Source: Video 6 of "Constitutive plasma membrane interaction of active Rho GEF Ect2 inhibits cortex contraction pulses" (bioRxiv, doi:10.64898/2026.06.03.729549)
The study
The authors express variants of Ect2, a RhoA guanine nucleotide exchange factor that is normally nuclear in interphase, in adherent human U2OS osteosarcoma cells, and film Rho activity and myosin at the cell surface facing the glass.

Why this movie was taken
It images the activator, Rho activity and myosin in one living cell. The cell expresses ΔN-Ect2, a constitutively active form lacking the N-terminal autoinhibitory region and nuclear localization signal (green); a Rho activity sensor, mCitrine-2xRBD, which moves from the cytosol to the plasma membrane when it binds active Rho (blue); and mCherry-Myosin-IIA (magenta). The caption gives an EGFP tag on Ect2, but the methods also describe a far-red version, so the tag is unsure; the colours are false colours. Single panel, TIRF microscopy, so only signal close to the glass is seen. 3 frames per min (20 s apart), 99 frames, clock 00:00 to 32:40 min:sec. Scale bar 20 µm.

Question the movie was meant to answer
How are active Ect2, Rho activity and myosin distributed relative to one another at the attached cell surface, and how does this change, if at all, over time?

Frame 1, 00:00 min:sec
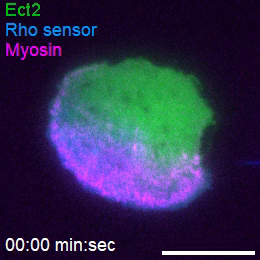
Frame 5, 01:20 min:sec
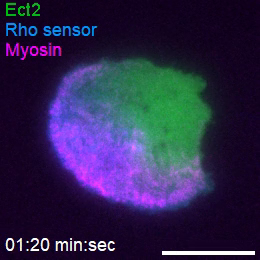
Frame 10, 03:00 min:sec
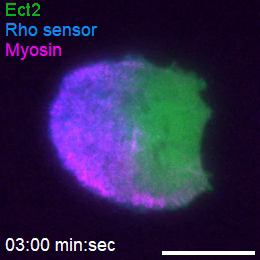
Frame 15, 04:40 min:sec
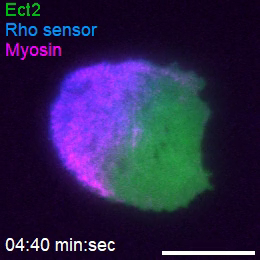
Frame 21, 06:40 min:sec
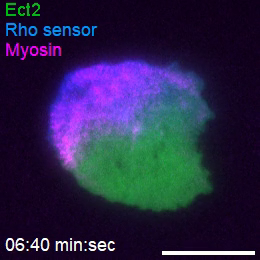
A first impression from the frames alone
Active Ect2 and Rho activity circle the cell as one wave in near antiphase. Seen: an Ect2-rich domain and a Rho sensor plus myosin-IIA domain stay complementary while the pattern turns one way for about one and three-quarter laps (about 17 min for the first lap, nearly 19 min later). The cell body does not turn. Known: Ect2 loads RhoA with GTP, so output would be expected where the activator is. Here Ect2-rich cortex stays low in Rho sensor for roughly half a lap although this Ect2 lacks autoinhibition. Inference: the amount of Ect2 at the surface does not set Rho output. Either Rho activation, or something downstream of it, drives Ect2 off, or a moving inhibitor keeps Rho low where Ect2 is abundant.

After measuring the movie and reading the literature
Rho activator is lowest where Rho is highest
In both of the 2 wave-forming cells filmed in these two colours, the active Rho activator Ect2 is dim at the attached surface where Rho is bright as a wave circles the cell, but the authors already report and plot this, including from this same cell, and its cause is untested.

The cause of this pattern cannot be tested with these movies: nobody filmed a membrane dye, an inert protein or a switch of Rho in a waving cell. The pattern itself is real, and the authors already report it.

Ect2 loads Rho with GTP, so one expects Rho to be high where active Ect2 sits. In 2 of 2 waving cells with both channels the opposite holds. Here a sector rich in active Rho and myosin-IIA circles the attached surface about 1.7 times in 33 min, with a period near 18 min, and Ect2 is dim where Rho is bright. The two are 173 degrees apart, with local r -0.98 and -0.95 in the untreated colours. The outline stays put and green is not clipped. The reader's change of lap time is not supported.

In Movie 5 a second waving cell shows the opposition less exactly, its Ect2 minimum trailing the Rho maximum by 1.3-2 min. The single GEF-H1 cell, driven by another activator, has activator and Rho rising together. In Movie 4, one cell, basal Ect2 and myosin lie on opposite sides.

The paper speaks of a prolonged delay between Ect2 and Rho. In a repeating wave, a half-cycle delay and immediate avoidance look alike. I infer, at about 40%, that Rho or something close downstream displaces Ect2. The lags at maximum fit this, and the plotted ΔPBC cell, lacking constitutive anchoring, has Ect2 in phase with Rho. But half-height timing gives no Rho lead: Rho rises a median 0.13 min after Ect2 falls, with wide spread.

A mechanical rival is nearly as likely, about 35%. In Movie 4 the cell body leans away from myosin (r -0.84), and its shift runs about 1.3 min ahead of myosin, close to the 1.0 min of basal Ect2. The Ect2 front is also nearly twice as broad as the Rho front. Against tilt as the whole cause, opposition persists at 1.7-3.4 um (r -0.60), though it fades below that. So Ect2 amount failing to set Rho output is reasonable for signal near the glass, not shown for membrane-bound Ect2. A moving inhibitor is possible too: RGA-3/4 follows Rho in egg waves.

The Results call the dynamics nearly perfectly anti-phasic. Supplementary Figure 3 plots this very cell, with n=26, and the Discussion concludes that Ect2 accumulation does not translate directly into local Rho. Other wave papers I opened have activator recruited with Rho, or more Ect2 giving more Rho. What remains is small: exactness of antiphase differs between two cells, and body lean is an uncontrolled confounder. An inert far-red protein plus a membrane marker would decide.

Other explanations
1) Body rocking or altered cell-glass distance makes much of the Ect2 change: about 35%. For: in Movie 4 (1 cell) the upper body lies away from basal myosin (r -0.84; best -0.94, body shift about 1.3 min ahead of myosin) and basal Ect2 shifts the same way (best -0.87, about 1.0 min ahead), so Ect2 and lean are hard to separate; broad Ect2 front. No inert control. Against: steady footprint, opposition at 1.7-3.4 um, and sensor rising where Ect2 falls, which excludes an equal distance effect on all channels but not an Ect2-specific cytosolic background. Movie 4 is a projection, so its basal rows may include body signal.
2) A moving inhibitor such as a RhoGAP keeps Rho low where Ect2 is abundant: about 15%. Known in Ect2-driven egg waves, where RGA-3/4 chases Rho (PMC9206115). Against: not imaged here, and does not by itself explain why Ect2 falls.
3) A true half-period (about 9 min) delayed action of Ect2 on Rho: about 5%. In a periodic signal it looks the same as immediate opposition, so these movies cannot exclude it.
4) Bleed-through, display or unmixing artefact: under 2%. Against: raw channels opposed, separate grey channels and single-channel traces, two-colour display in a second cell, in-phase GEF-H1 cell.

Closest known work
Nearest: the source preprint (opened) reports the same finding in the same cell. Left as new: only the timing detail and the body-lean caveat. 
PMC9206115 (opened, passages): Ect2 with RGA-3/4 drives Rho waves in frog and starfish; RGA-3/4 follows Rho by 15 s. Same: Ect2-driven Rho waves with delayed inhibition. Differs: no Ect2-Rho opposition in the passages read, seconds rather than minutes. 
PMC4905281 (opened, passages): Ect2 overexpression elicits Rho waves followed by inhibitory F-actin; its model has more local Ect2 giving higher Rho, the opposite sign. 
PMC7710677 (opened, passages): U2OS pulses, GEF-H1 recruited by active Rho, myosin as delayed inhibitor; GEF goes with Rho. 
PMC12324453 (opened, passages): states active RhoA recruits Ect2, the opposite relation. 
PMC10659369 (opened, passages): Drosophila Ect2/Pebble and RhoGAP15B needed for actomyosin waves; no such phase in the passages read. 
PMC4849138 could not be opened.

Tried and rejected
Unmixed Ect2 amplitudes rejected because they go negative. A first Movie 5 analysis that included the neighbour overlap and the moving edge gave -138 deg and a 6 min positive-lag peak; replaced by always-in-cell pixels. Movie 5 Ect2 folds of 1.8-6.6 may still include cell movement. A spatial-scale analysis returned NaN and was redone; the redo stopped before Movie 5, so the fine-scale opposition is from 1 cell. The Movie 5 neighbour's green varies weakly with its magenta (CV 0.07, r +0.58) and is not a waving control. Lap slowing from 17 to 19 min not supported.

